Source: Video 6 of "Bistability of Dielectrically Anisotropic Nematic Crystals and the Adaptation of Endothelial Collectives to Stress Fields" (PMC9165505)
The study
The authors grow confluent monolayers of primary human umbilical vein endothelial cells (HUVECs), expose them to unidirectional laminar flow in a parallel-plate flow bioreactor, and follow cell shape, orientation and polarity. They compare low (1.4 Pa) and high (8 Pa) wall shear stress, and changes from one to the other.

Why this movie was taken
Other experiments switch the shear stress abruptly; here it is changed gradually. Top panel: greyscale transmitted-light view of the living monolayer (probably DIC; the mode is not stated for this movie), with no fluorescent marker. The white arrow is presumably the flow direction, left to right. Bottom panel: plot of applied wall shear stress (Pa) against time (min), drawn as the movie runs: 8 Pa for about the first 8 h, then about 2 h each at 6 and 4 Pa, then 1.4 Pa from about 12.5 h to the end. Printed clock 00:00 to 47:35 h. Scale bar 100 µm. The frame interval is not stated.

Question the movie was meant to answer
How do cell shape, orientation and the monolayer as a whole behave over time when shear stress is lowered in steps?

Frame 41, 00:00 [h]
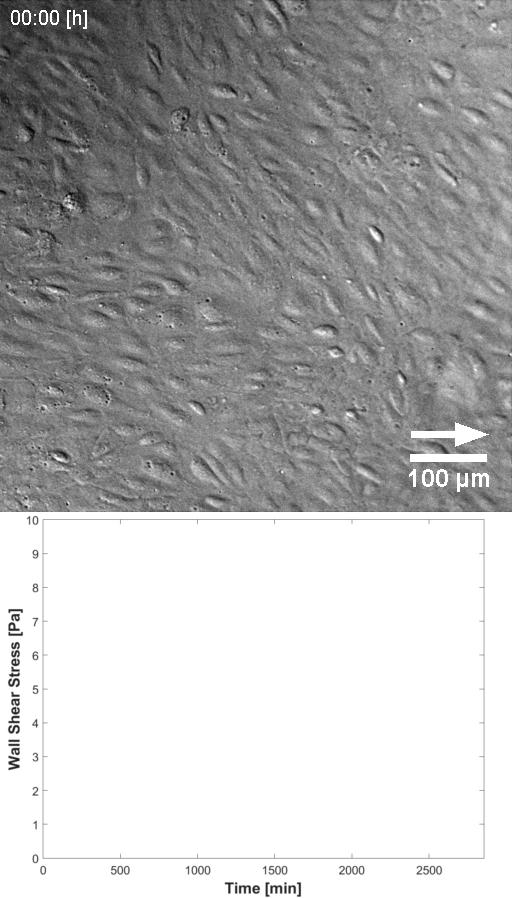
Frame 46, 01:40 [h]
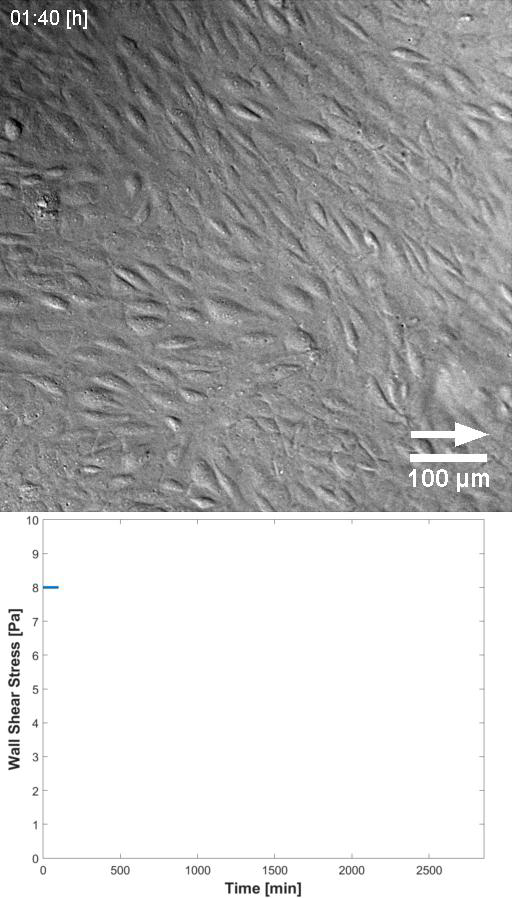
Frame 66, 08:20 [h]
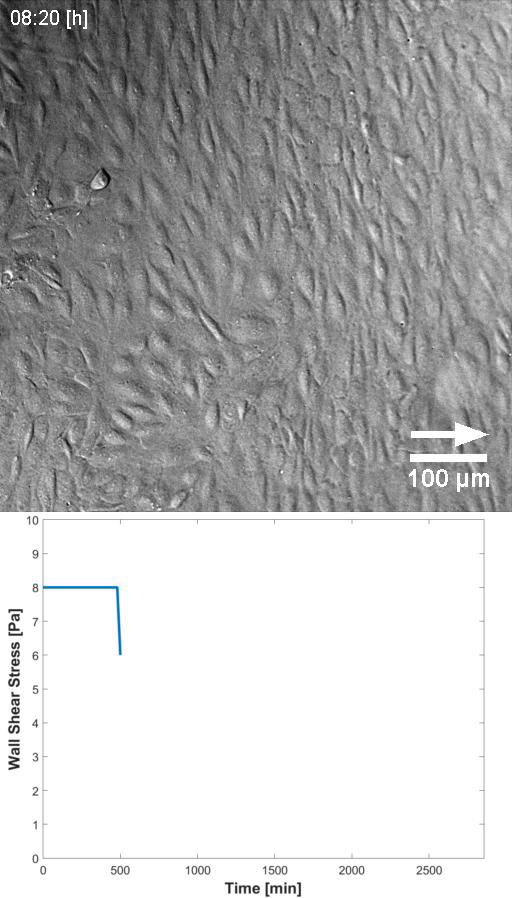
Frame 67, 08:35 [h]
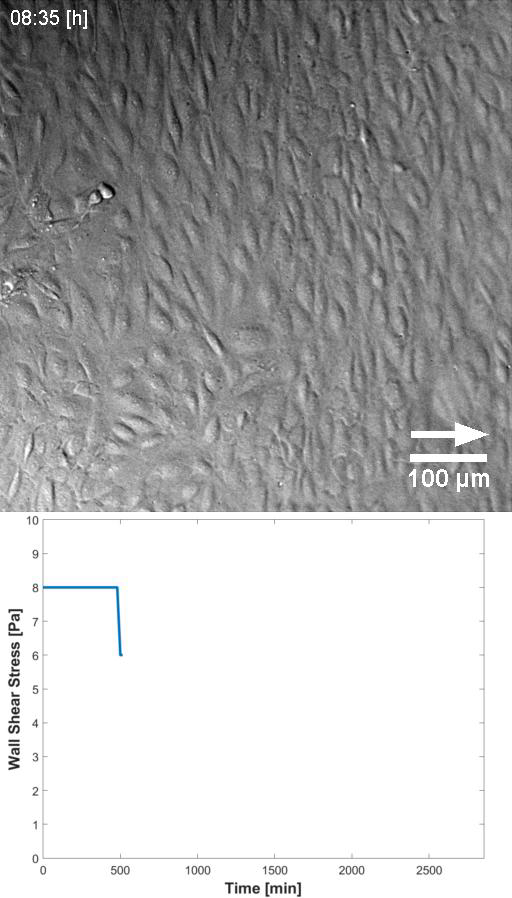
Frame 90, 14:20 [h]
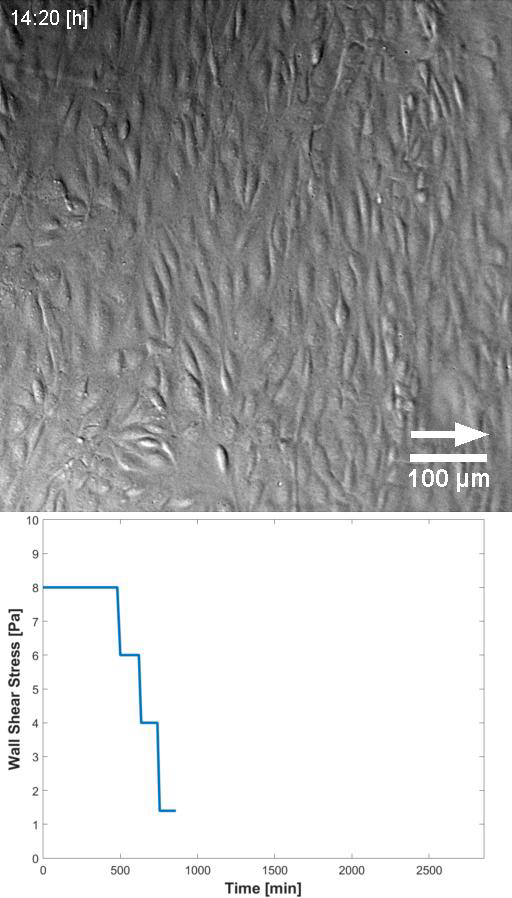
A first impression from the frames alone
Order is built by turning slim cells but lost by cells becoming short and round. Seen: under 8 Pa, cells become slim by 01:40 and then turn while staying slim. At 1.4 Pa the way back differs: cells become shorter and more oval as the axes scatter, and they do not turn back as spindles. Inference: lowering shear may first remove the tension that keeps cells long, so they can no longer express an axis. Shape and orientation would then be separately controlled, with different return paths.

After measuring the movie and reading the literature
Cells rotate while slim, then shorten and scatter
In one filmed field, an already slim and partly aligned sheet of vessel-lining cells swung round under strong flow with little change in typical cell shape, but after the flow was weakened about half of the followed cells shortened and the sheet scattered in place instead of swinging back.

What could not be tested comes first: the movie has no actin, force or junction signal, cells were not followed to their fate, and it is one field. The tension part of the proposal is therefore untested, and no call remains to add more.

The first reader proposed that high shear builds order by turning slim cells, that low shear removes it by making cells short, and that shape and orientation are separately controlled. I inverted the DIC shading, segmented about 190-260 cell bodies per frame and calibrated on synthetic ellipses.

Half of the description holds. Under 8 Pa the median aspect ratio stays at 2.5-2.7 while the mean axis swings from 148 to 105 degrees. About 33 of 84 long tracks end slim and turned by more than 25 degrees, although individual shapes fluctuate both ways. After the drop to 1.4 Pa, aspect ratio falls from 2.8 (20 h) to about 1.65 while the mean axis stays near 90 degrees until 32 h. Of 222 tracks, 49% shorten by more than 15% and 23% lengthen, against 26-31% shortening on the plateau. Turning while slim is 5-8%, no more than the plateau's 6%.

'Order is built' does not fit. At clock 0 the sheet is already slim and ordered (S 0.60), only oblique to the flow; early slimming is about 8%. Three of four quadrants re-aim coherently; the fourth disorders and re-forms. In Video S3 and the paper's Fig 1f,g, elongation does not precede alignment at 8 Pa. Video S2, at 1.4 Pa, does show elongation without a rise in order.

The causal inference is not supported. Order drops 0.77 to 0.66 between 12.5 and 20 h at unchanged aspect ratio, and cells that remain slim also lose common direction. But aspect ratio reaches half-loss 2.8 h before order, and Fig S5a keeps mean angle high until about 25 h, later than I measure. I find no consistent leader. Against order, the two paths nearly overlap; a wide loop appears only against mean tilt, which confuses an oblique ordered sheet with a disordered one. In the paper, Src inhibition blocks loss of shape and orientation together, which suggests coupling.

Video S5, a small field, shows reorientation without clear shortening, so this return mode is not shown to be general.

The source paper already reports lasting disorder with weak anisotropy here, and both time courses for the sharp switch. The joint time course and the rotation of a pre-aligned sheet are modest additions. The useful test is to start from sheets pre-aligned at known angles and ask whether they rotate or melt.

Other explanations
1. First reader's: tension/elongation lost first, so cells cannot express an axis. FOR: AR reaches half-loss about 2.8 h before S; Fig S5a shows mean angle holding to about 25 h, while my AR is already falling from 20 h; short shapes make axes noisy. AGAINST: S falls 13-20 h at constant AR; cells that remain slim also lose common direction; the paper's text says junctional tension relaxes once order is reached, when cells are still long. The needed test, force or live actin during the step-down, cannot be run. Probability 0.18.
2. True shape/orientation hysteresis. FOR: in AR against mean tilt the paths differ (tilt 45 deg at AR about 2.55 up, about 1.6 down). AGAINST: in AR against order they nearly overlap (AR 2.6: S 0.56-0.72 up, 0.60 down); tilt confuses an oblique ordered sheet with a disordered one, and order is never built from disorder here. Probability 0.1.
3. A dying or rounding subset lowers AR. AGAINST: counts stay about 220-260 and about half of 222 tracks shorten. Tracks were not followed to fate, so not excluded. Probability 0.05 as main cause.
4. DIC or focus artefact. AGAINST: synthetic calibration and visibly rounder cells. Probability 0.05 for the AR fall; high for the late 115-135 deg director.
5. Time in culture rather than shear: cannot be excluded from this movie, as there is no 48 h constant-8 Pa movie; the paper's text says order persists in unaltered flow.

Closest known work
Nearest, opened: PMC9165505 (source). Same: after 8 to 1.4 Pa, cells end short and randomly oriented; AR and orientation are plotted over time for the sharp switch. Left as new: the joint AR/order time course and tracking for the gradual switch, and the rotation of a pre-aligned sheet. Also opened (passages): PMC3164210, alignment under flow over time; no shear reduction or shape-versus-order path in those passages. Abstract openings only: PMC7005002 (lymphatic endothelial cells perpendicular at maximal shear), PMC8551710 and PMC4941569 (shear or shear plus strain alignment), PMC4337723 (shear set point). Six searches of open titles and abstracts found nothing closer.

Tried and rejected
Fourier power anisotropy: dominated by the DIC axis. Late director (115-135 deg after 37 h): DIC bias, since random short ellipses give 130-136 deg. AR-versus-tilt loop as hysteresis: tilt confuses oblique order with disorder. 'Coherent rotation everywhere': three quadrants keep S 0.54-0.86 through 8 h, but the bottom-left drops from 0.75 to 0.35 at 6 h. 'Disorder clearly comes first': withdrawn, because local order leads by only about 1 h, AR leads at half-loss, and Fig S5a disagrees.

